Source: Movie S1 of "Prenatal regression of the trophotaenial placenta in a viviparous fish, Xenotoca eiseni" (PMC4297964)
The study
Embryos of this fish develop inside the mother's ovary. They carry trophotaeniae, branching ribbon-like processes that extend from the perianal region, are derived from the hindgut, are not fused to maternal tissue and take up maternal nutrients. The authors examine the structure of these processes during pregnancy and what happens to them around birth.

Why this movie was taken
It is part of the basic description of the trophotaeniae, filmed live in an embryo at the 3rd week after mating (pregnancy lasts about five weeks). No treatment, stain or fluorescent marker is mentioned; the image is a single greyscale panel, and the exact microscope and lighting for this movie are not stated. The printed clock runs from 0 to 9.906 s over 50 frames, about 0.2 s apart. Scale bar 750 µm.

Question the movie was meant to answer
Is there any movement inside the trophotaeniae of a living embryo, and if so, where and in what pattern?

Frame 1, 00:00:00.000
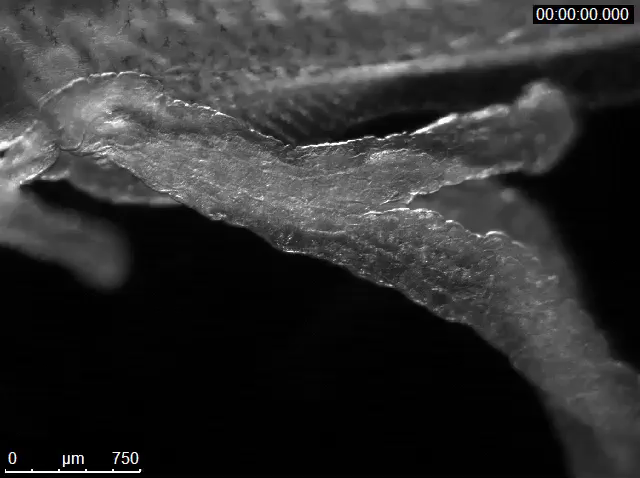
This third-week embryo carries its feeding organ outside its body: trophotaeniae, outgrowths of the hindgut that spread from the perianal region into the fluid of the mother's ovary. A thick process leaves its base beneath the trunk, where star-shaped melanophores dot the skin, and forks into a short blunt branch and a longer one, while other processes lie out of focus behind and beside it. The main ribbon is roughly half a millimetre wide, and its free, slightly scalloped margin fits an epithelium folded over a soft core, giving a large surface to the ovarian fluid.

In goodeids generally, this epithelium resembles absorptive gut: its cells take up maternal proteins and other nutrients by endocytosis and pass them to a vascularised connective-tissue core. Because the ribbons do not fuse with maternal tissue, anything absorbed must be carried to the body by the embryo's own circulation. The movie therefore asks whether something moves inside the living ribbons, and along what routes; blood cells in capillaries are the leading candidate, with muscular contraction or passive sway as alternatives.

For now the processes look intact and extended. Fine granular texture fills the core, but a single unlabelled frame cannot show which grains are blood cells or whether any are moving.

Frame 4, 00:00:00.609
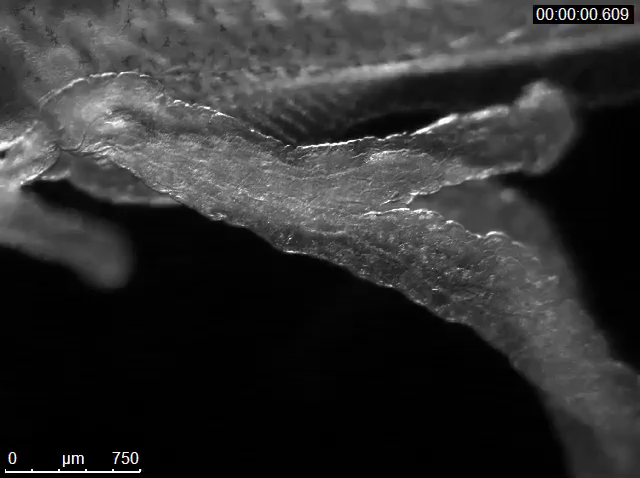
Blood is probably already moving through the trophotaenia while the organ holds its shape. The base, the fork and the scalloped epithelial margin stay within about 2 µm over these 0.6 s, so no contraction wave or bending is visible. The out-of-focus process below the base seems to slide by roughly 10 µm, more like passive sway than active movement.

Inside the still outline, brightness changes most along narrow lengthwise lines in the stem and, most strongly, in the longer branch, where each step is two to three times larger than in the tissue just beside them. The trunk skin hardly changes. Narrow lines that flicker between quiet flanks are what blood cells passing through small vessels would produce, and image noise would not be confined in this way. Along one line in the longer branch, bright and dark spots step toward the body by about 20 µm between frames, near 0.1 mm/s, which fits blood returning from the absorptive surface. A heartbeat-linked pulse cannot be read from so few frames.

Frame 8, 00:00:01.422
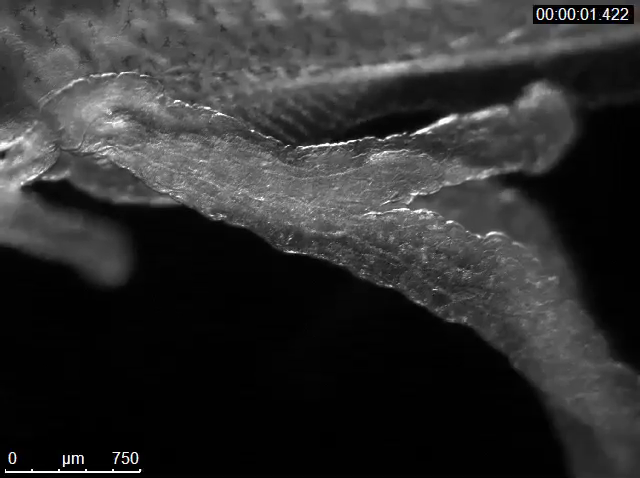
Blood-like movement continues within the trophotaenia without any change in its shape. The base, the fork, the scalloped epithelium and the melanophores of the nearby skin stay in register over these 0.8 s, with no narrowing or bending, so muscular contraction becomes a less likely source. The blurred process below the base shifts by only a few micrometres, consistent with passive sway.

The faint lengthwise streaks are where brightness changes most. They lie along narrow lines, while the tissue on either side stays much steadier. Fixed connective-tissue fibres could share this alignment but would not keep changing, so these are probably vessels. Two directions now appear: along a line running from mid-stem into the longer branch, the pattern steps away from the body by some 70 µm between frames, about 0.4 mm/s, whereas along another line farther down the longer branch it moves toward the body at roughly 0.1 mm/s or less. Outgoing and returning blood in separate vessels would fit. The movement has no clear pause, though sampling every 0.2 s could miss a heartbeat-linked pulse.

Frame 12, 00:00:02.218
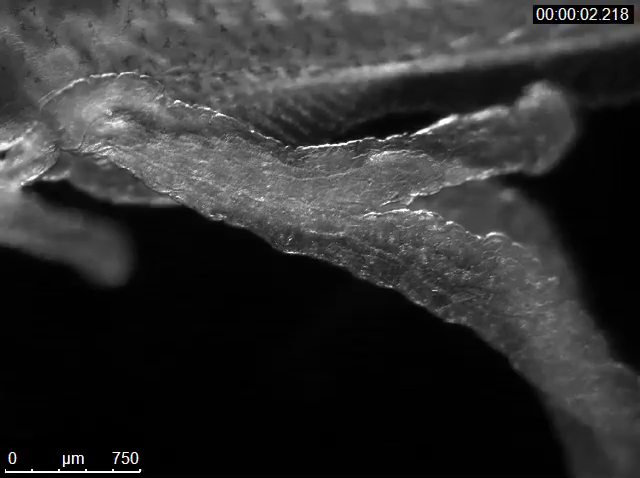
The internal movement continues on both sides of the fork. The scalloped margin and the coarse bright clusters of the longer branch keep their places to within about 4 µm over these 0.8 s, so its folded surface is stationary. Within it, however, narrow lengthwise lines change two to three times as much as the tissue beside them, more strongly than the smoother core of the stem and the short branch does. The bright outer edge at the fork, equally crisp, changes no more than its surroundings, so small shifts of the whole tissue do not explain this.

Blood cells passing through vessels that serve both branches are the likeliest cause. In the longer branch, spots along one line again move toward the body, which would carry absorbed nutrients inward. A curved line running from the stem into the short branch also changes along its length, so it probably marks a vessel too, but its direction is unclear. Neither branch contracts or bends, and no pause or surge stands out.

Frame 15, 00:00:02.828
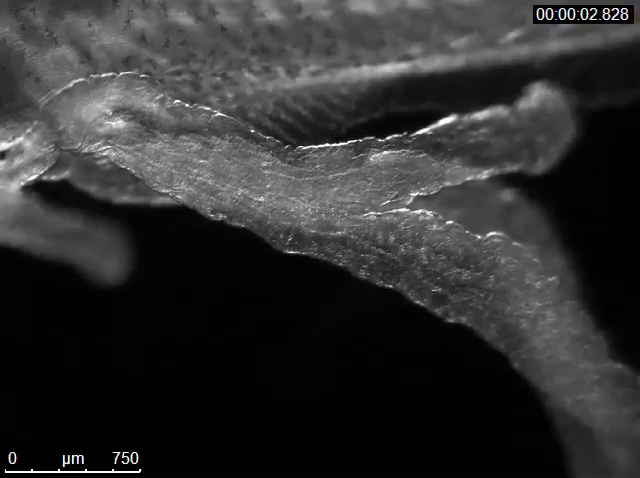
The trophotaenia stays mechanically quiet while blood probably goes on moving through its core. Over these 0.6 s the fork and both branches keep their places to within about 3 µm, while narrow lengthwise lines in the stem and both branches change from frame to frame two to five times as much as the tissue flanking them. That confinement to lines fits flow driven by the embryo's heart, which could carry absorbed nutrients inward without the ribbon moving.

The short branch continues for more than half a millimetre beyond the lobe-like border of its smooth core. A changing line in its shaded side runs past that border, so blood probably reaches farther toward the blunt tip, and the border is more likely a fold or the limit of sharp focus. Direction is not clear in so short an interval, and no shared surge appears across the lines.

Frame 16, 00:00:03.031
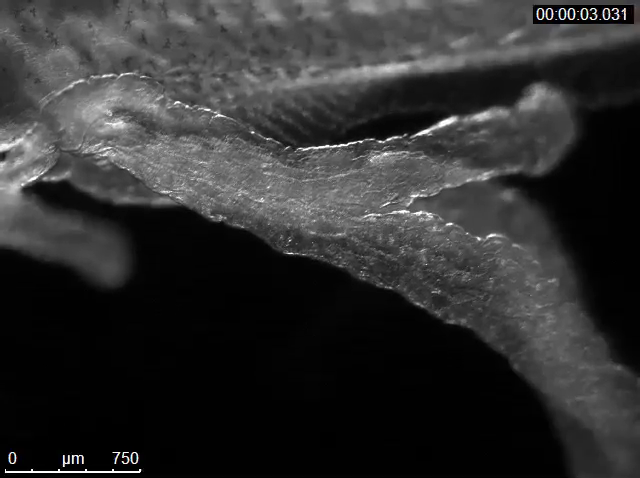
The embryo's body and its trophotaenia are nudged together over these 0.2 s, and the ribbon swings farther than the body does. The trunk skin moves by 3 to 5 µm, the ribbon's base by about 6 µm, and the fork and longer branch by about 9 µm, all toward the ribbon's free side. The short branch's tip moves slightly less, about 8 µm, and the blurred process near the base about 6 µm. Neither branch narrows.

Amplitude that grows away from the trunk fits a soft appendage swung from its attachment by a small body movement, or by a jolt to the preparation, rather than contraction of the ribbon's own muscle. One step cannot show rhythm.

The narrow lines in the stem and both branches that probably mark blood flow still change more than most of the tissue beside them. Part of that change must come from the sway, so this interval is weaker evidence for flow than those with a still outline, and no direction can be read.

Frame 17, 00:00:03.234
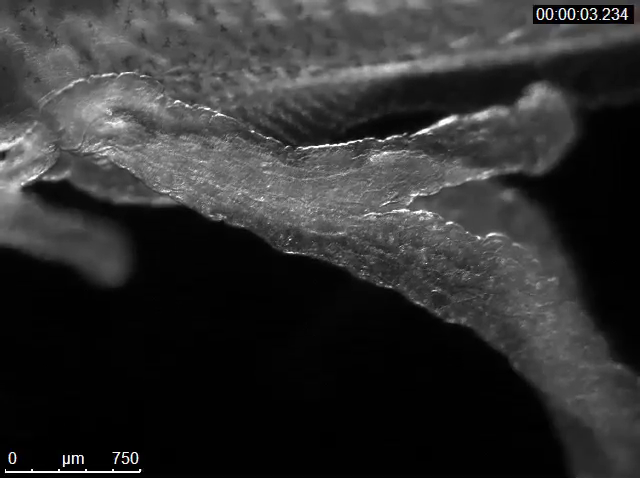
The trophotaenia springs back toward the body. The fork and the longer branch return by about 6 µm, some two thirds of the previous displacement, the base by about 5 µm and the trunk skin by 3 to 4 µm. The rebound keeps the same gradient as the outward nudge, largest in the free ribbon and smallest at the trunk, and neither branch narrows or passes on a constriction. A soft appendage carried by a brief body movement and then recoiling fits this better than contraction of its own wall, although a jolt to the whole preparation could also begin and end so quickly. One there-and-back movement does not establish a rhythm.

Narrow lengthwise lines in the core still change about two to three times more than their flanks, as blood cells passing through vessels would make them do. In the longer branch the pattern along one such line again steps toward the body, but the recoil contributes to the change here, so the evidence for flow is weaker.

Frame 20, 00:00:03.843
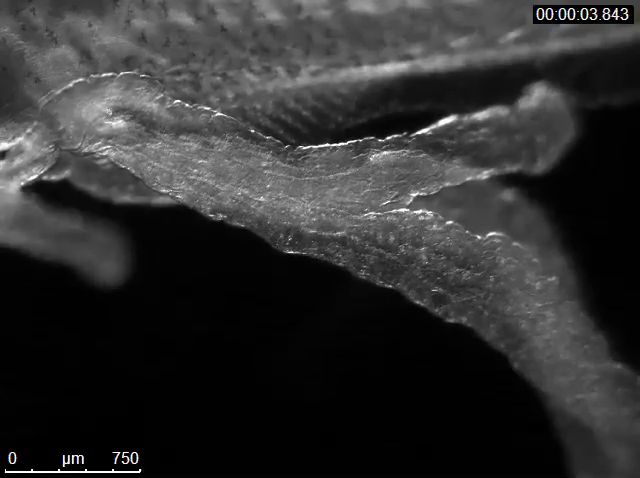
The trophotaenia finishes settling. The fork and longer branch hold for most of these 0.6 s and then ease back by about 4 µm, which returns them close to where they lay before the nudge near 3.0 s. Neither branch narrows or bends, and no second nudge of that size appears. Hearts of small fish embryos commonly beat about two or more times per second, so a push from each beat should probably have returned in this interval. Its absence favours a single body movement or a jolt, although sampling every 0.2 s could still hide a brief pulse.

With sway small, narrow lines in the stem and in both branches still change from frame to frame, several times more than the tissue beside them in the stem and at the root of the longer branch. Coarser bright clusters persist. Blood cells running through vessels beneath a quiet absorptive epithelium would explain this, though no reliable direction can be read here.

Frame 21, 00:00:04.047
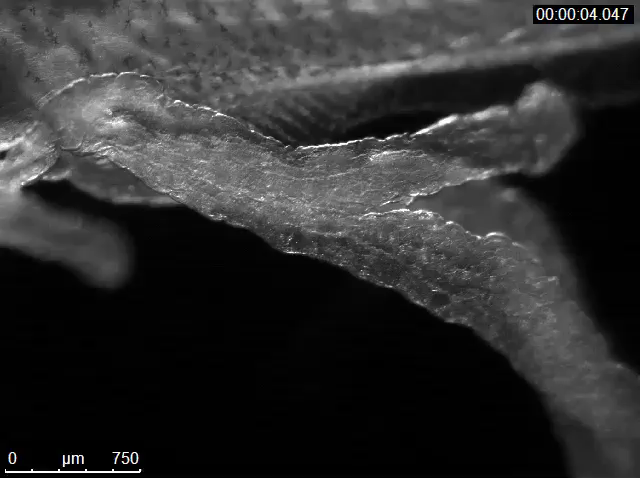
The trophotaenia stays still over these 0.2 s. The fork, the scalloped epithelial margin and the blunt tip of the short branch keep their places to within a few micrometres, with no narrowing or bending. The nudge near 3.0 s has still not repeated, which again argues against contraction of the ribbon's wall or a strong push from each heartbeat.

Within this quiet outline, the fine grain changes everywhere in the stem and both branches, but the texture of the stationary skin changes sharply in the same step. The image as a whole has been redrawn, so this interval cannot separate blood flow from rendering. The narrow lines that probably mark vessels still change about twice as much as the tissue beside them, which is compatible with continued flow beneath the folded epithelium of both branches, as nutrient uptake along the whole organ would require. Neither direction nor a pulse can be taken from this step.

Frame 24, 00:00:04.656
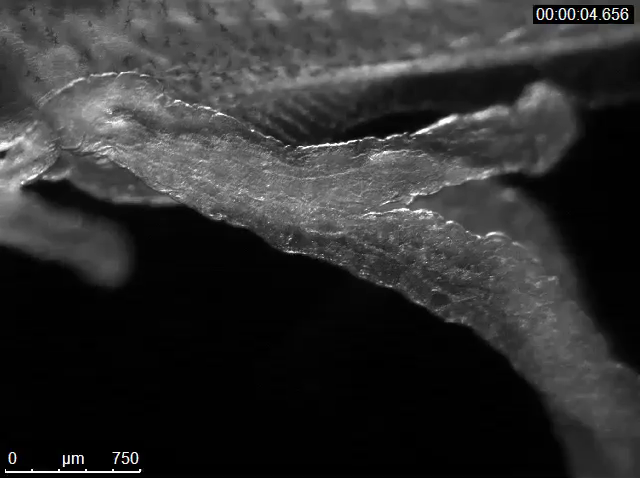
Blood probably keeps passing through the neck of the trophotaenia while the organ stays mechanically quiet. Over these 0.6 s the base, the fork and the scalloped epithelium hold their places to within about 3 µm, and the nudge near 3.0 s has not returned.

The attachment offers a local comparison. The bright fold at the base and the nearby melanophores keep their form, while in the adjoining stem several separate lengthwise lines change, the clearest about five times as much as the tissue beside it. Vessels in the core would give this pattern. Because the ribbon is joined to the embryo only here, all blood supplying and draining both branches must cross this neck. Traffic in both directions is visible farther out: spots step away from the body along a line from mid-stem into the longer branch, and toward it along another line in that branch. Outward and return vessels therefore probably lie side by side, though which line at the neck carries which is not resolved, and no pulse can be read.

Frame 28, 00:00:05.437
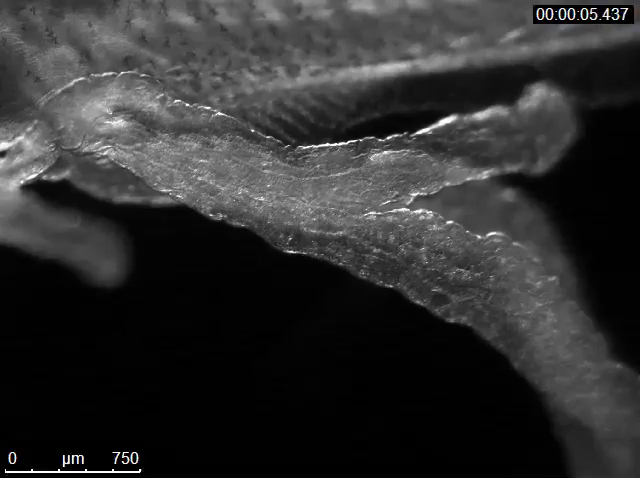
The trophotaenia stays mechanically quiet for another 0.8 s, with no bending, narrowing or repeat of the nudge near 3.0 s, while blood probably keeps moving through its core. Halfway through the recording, no travelling constriction has appeared, so peristalsis of the ribbon wall is an unlikely source of the internal movement.

At the fork, a thin curved line running from the stem into the short branch persists in position in every frame, but its brightness changes along its length more than twice as much as the tissue beside it. A fixed fold or connective-tissue boundary should not do that when the outline is still, so the line is probably a vessel with blood passing through it. In the longer branch the movement is clearer: along one narrow line, bright and dark spots step toward the body by about 20 µm between frames, roughly 0.1 mm/s. A dark oval near that branch's outer margin keeps its place and contrast, and probably is fixed tissue between vessels. No pulse can be read.

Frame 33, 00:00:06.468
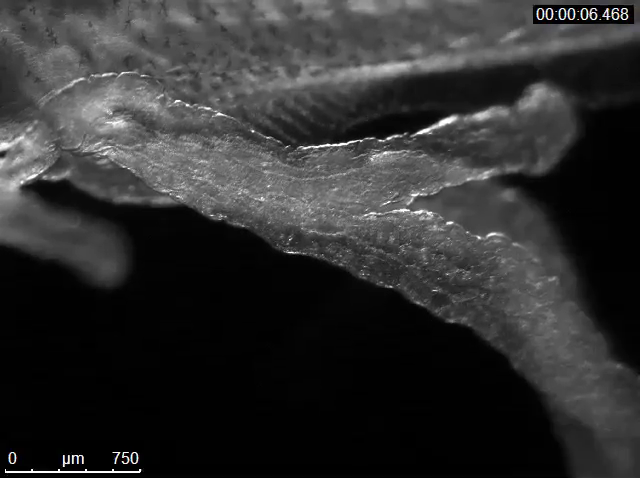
The trophotaenia shows no new event over this second apart from a slow sag of about 3 µm away from the trunk at the fork, and both branches keep their width. A ribbon this quiet does little to stir the fluid around it. Nutrient supply at its surface therefore probably depends on the ovarian fluid and on the large folded epithelium, while blood in the core carries absorbed material away.

That blood movement remains the likeliest cause of the internal change, which is again concentrated in narrow lengthwise lines. The line from mid-stem into the longer branch steps outward, and another line in that branch steps toward the body, as supply and return in separate vessels would require. The curved line into the short branch also keeps changing along its length, which fits a vessel better than a fixed fold. The dark oval in the longer branch holds its contrast. No pause or heartbeat-linked pulse is visible.

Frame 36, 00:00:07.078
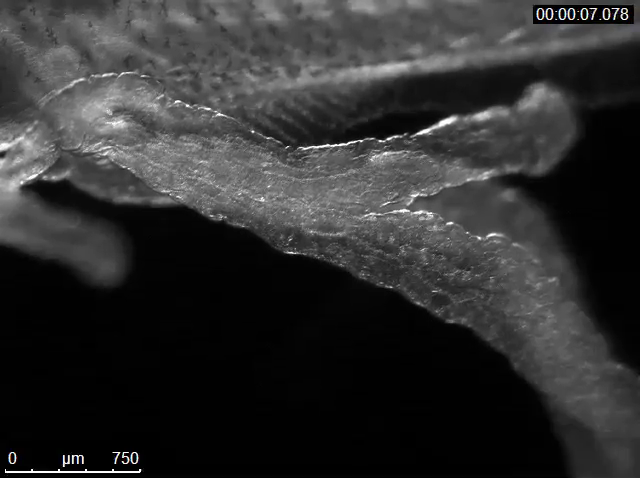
Return flow is probably at its most legible here, in the longer branch of a trophotaenia that is otherwise still. Over these 0.6 s the fork, the scalloped epithelium and both branches move by less than 3 µm, with no bending or narrowing. Along a narrow line in the middle of the longer branch, the spots shift by some 15 to 20 µm toward the body from one frame to the next, just under 0.1 mm/s, while the epithelial folds beside them stay fixed. Blood cells in a small draining vessel would move in this way, bringing absorbed nutrients inward.

The line from mid-stem into the longer branch again steps the other way, away from the body and several times faster, as a supplying vessel would. The curved line into the short branch keeps changing without a clear direction. The dark oval near the longer branch's outer margin stays unchanged, which fits fixed tissue rather than passing cells. No pulse can be followed.

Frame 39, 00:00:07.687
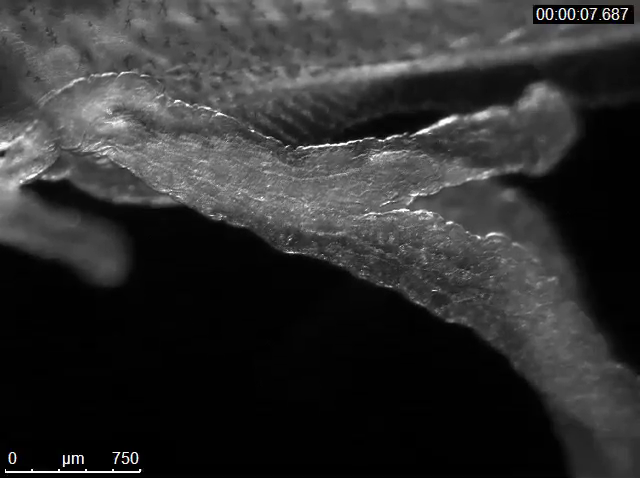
Blood probably keeps circulating through the trophotaenia, with no new event and no contraction over these 0.6 s. The fork, the scalloped epithelial margin and both branches move by about 3 µm or less, and the oblique stripes between stem and trunk, probably developing anal-fin rays, also keep their places. With the body and its appendage nearly at rest, neither trunk movement nor sway readily explains the change in the core.

That change is strongest along narrow lines, including the lengthwise one that enters the root of the longer branch, where brightness varies about four times as much as beside it. Its pattern now steps toward the body by nearly 100 µm between frames, around 0.5 mm/s, and a second line farther along the branch also moves inward, more slowly. Two draining vessels of different size would fit, carrying absorbed nutrients toward the embryo. The curved line into the short branch changes as well, so it is probably another vessel rather than a tissue boundary. No heartbeat-linked pulse can be read.

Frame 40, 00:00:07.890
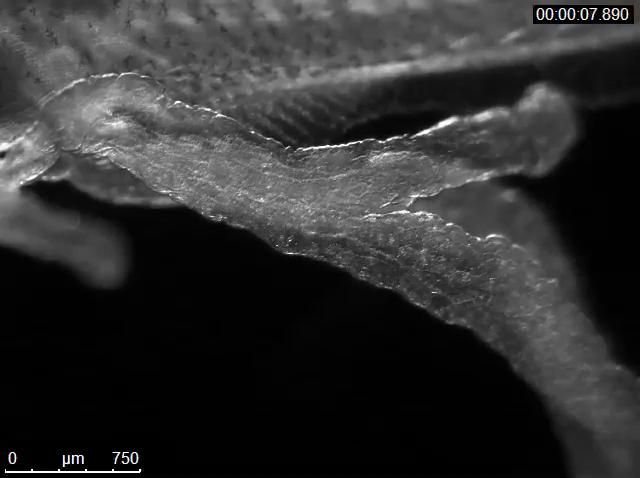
The embryo and its trophotaenia are nudged again. Over these 0.2 s the fork and longer branch swing by about 8 to 9 µm away from the trunk, the base and the blurred process below it by between 5 and 6 µm, and the melanophore-bearing skin itself by 3 to 6 µm in the same direction. The direction, size and outward-growing gradient match the shift near 3.0 s.

Neither branch narrows, bends or passes on a constriction, so the appendage was probably swung by a small movement of the body, or by a jolt to the preparation, rather than by its own wall. About 4.9 s separate the two shifts, too long for single heartbeats; an occasional body twitch or a disturbance of the bath is possible, but two events do not establish rhythm.

In the longer branch the pattern along one line still steps toward the body, as returning blood would, but the sway contributes, so this step adds little evidence for capillary flow.

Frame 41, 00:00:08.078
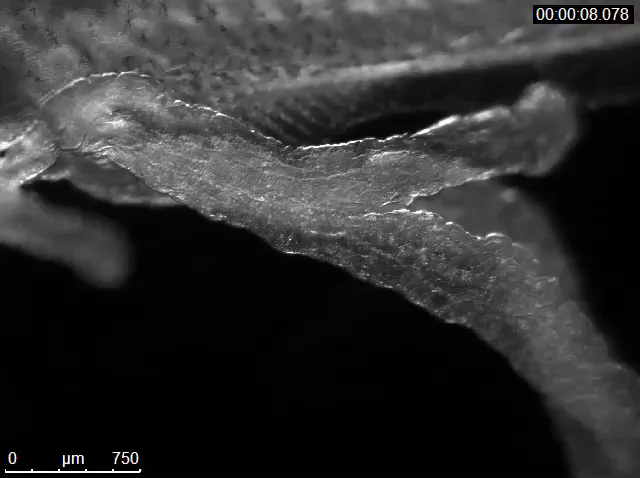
The trophotaenia recoils. The fork and the longer branch swing back toward the trunk by nearly 7 µm, about four fifths of the outward nudge, the base by about 5 µm and the skin by 3 to 5 µm, with no narrowing or bending. This repeats the sequence at 3.0 to 3.2 s, a brief outward movement and a rebound shared by body and ribbon. It fits a soft, gut-derived appendage carried along by the embryo or its support better than contraction of its own wall, and its trigger remains unknown.

A lengthwise line where the stem enters the longer branch looks clearer, but the melanophores sharpen in the same step, so the image has been redrawn and the clarity is not a biological change. The line lies where brightness has been changing most strongly from frame to frame, so it is probably a vessel carrying blood rather than a fold. This step itself cannot show flow, direction or pulse.

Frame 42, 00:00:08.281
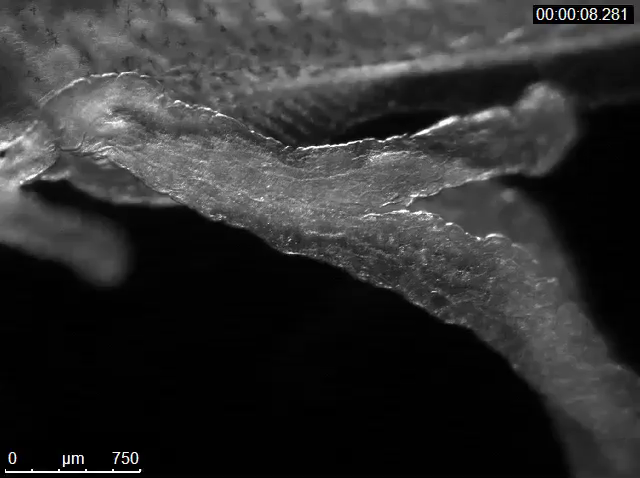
The trophotaenia settles after its second nudge, with its free part easing outward again. The fork and longer branch drift about 4 µm away from the trunk while the skin moves by less than 1 µm, so the earlier return does not continue and the soft ribbon swings a little on its own. Neither branch narrows or bends.

Narrow lines in the stem and in both branches change up to about three times as much as the tissue beside them, as blood cells in vessels would make them do. The line from mid-stem into the longer branch steps away from the body. The lengthwise line at that branch's root keeps its place while its brightness changes, which is what a fixed vessel with moving contents should show. A bright speck beside the dark oval, near where two such lines cross, brightens without travelling; in one step this could be a passing cell or light glinting from the surface. No pulse can be read.

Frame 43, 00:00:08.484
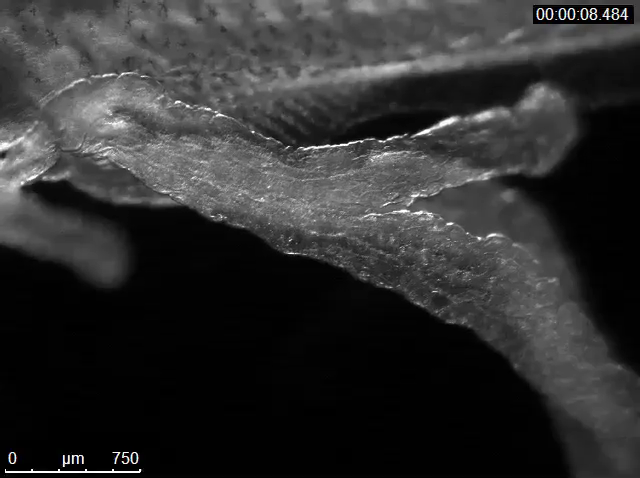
The embryo's body shifts slightly again, but the free part of the trophotaenia does not follow. Over these 0.2 s the trunk skin moves by 2 to 4 µm, the ribbon's base by 3 µm and the blurred process below it by about 5 µm, all toward the ribbon's free side, while the fork and longer branch stay within half a micrometre. Neither branch narrows. The movement is less than half the size of the nudge at 7.890 s at the ribbon's base and fades along the stem, so it probably comes from the body or its support, absorbed by the soft ribbon, rather than from the processes swaying by themselves.

Beside the bright fold at the base, lengthwise lines in the stem still change about three times as much as the tissue flanking them, and the same holds at the root of the longer branch. Blood cells passing through vessels toward and away from the body remain the likeliest cause, although this single step does not show direction or a heartbeat-linked pulse.

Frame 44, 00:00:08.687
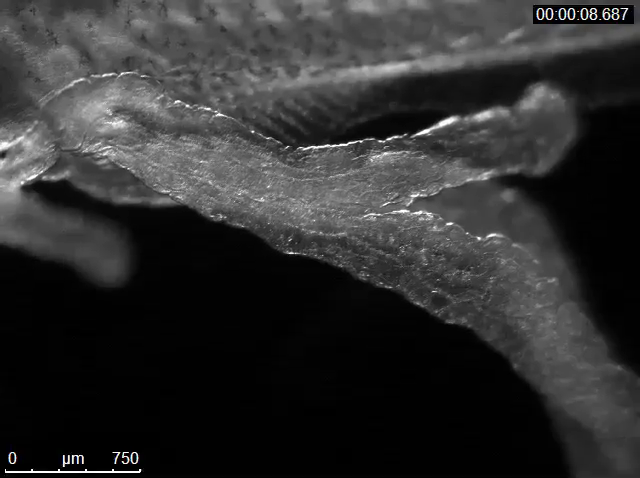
The trophotaenia is nearly at rest over these 0.2 s, and blood probably keeps moving through its core. The trunk and the base ease back by about 1 to 2 µm after the shift at 8.484 s, the fork and both branches stay in register, and the blurred process below the base holds its place. No narrowing or bending appears.

In the stem just beyond the attachment, brightness along a lengthwise line is rearranged about five times as strongly as in the tissue beside it, and a similar contrast appears at the root of the longer branch, while the epithelial edge stays fixed. Blood cells moving through narrow vessels would explain this without the ribbon itself moving, and would link the absorptive surface to the embryo's circulation. The contrast with the flanks and with the quiet skin is too large for simple flicker, but one step gives no flow direction, return path or heartbeat-linked pulse.

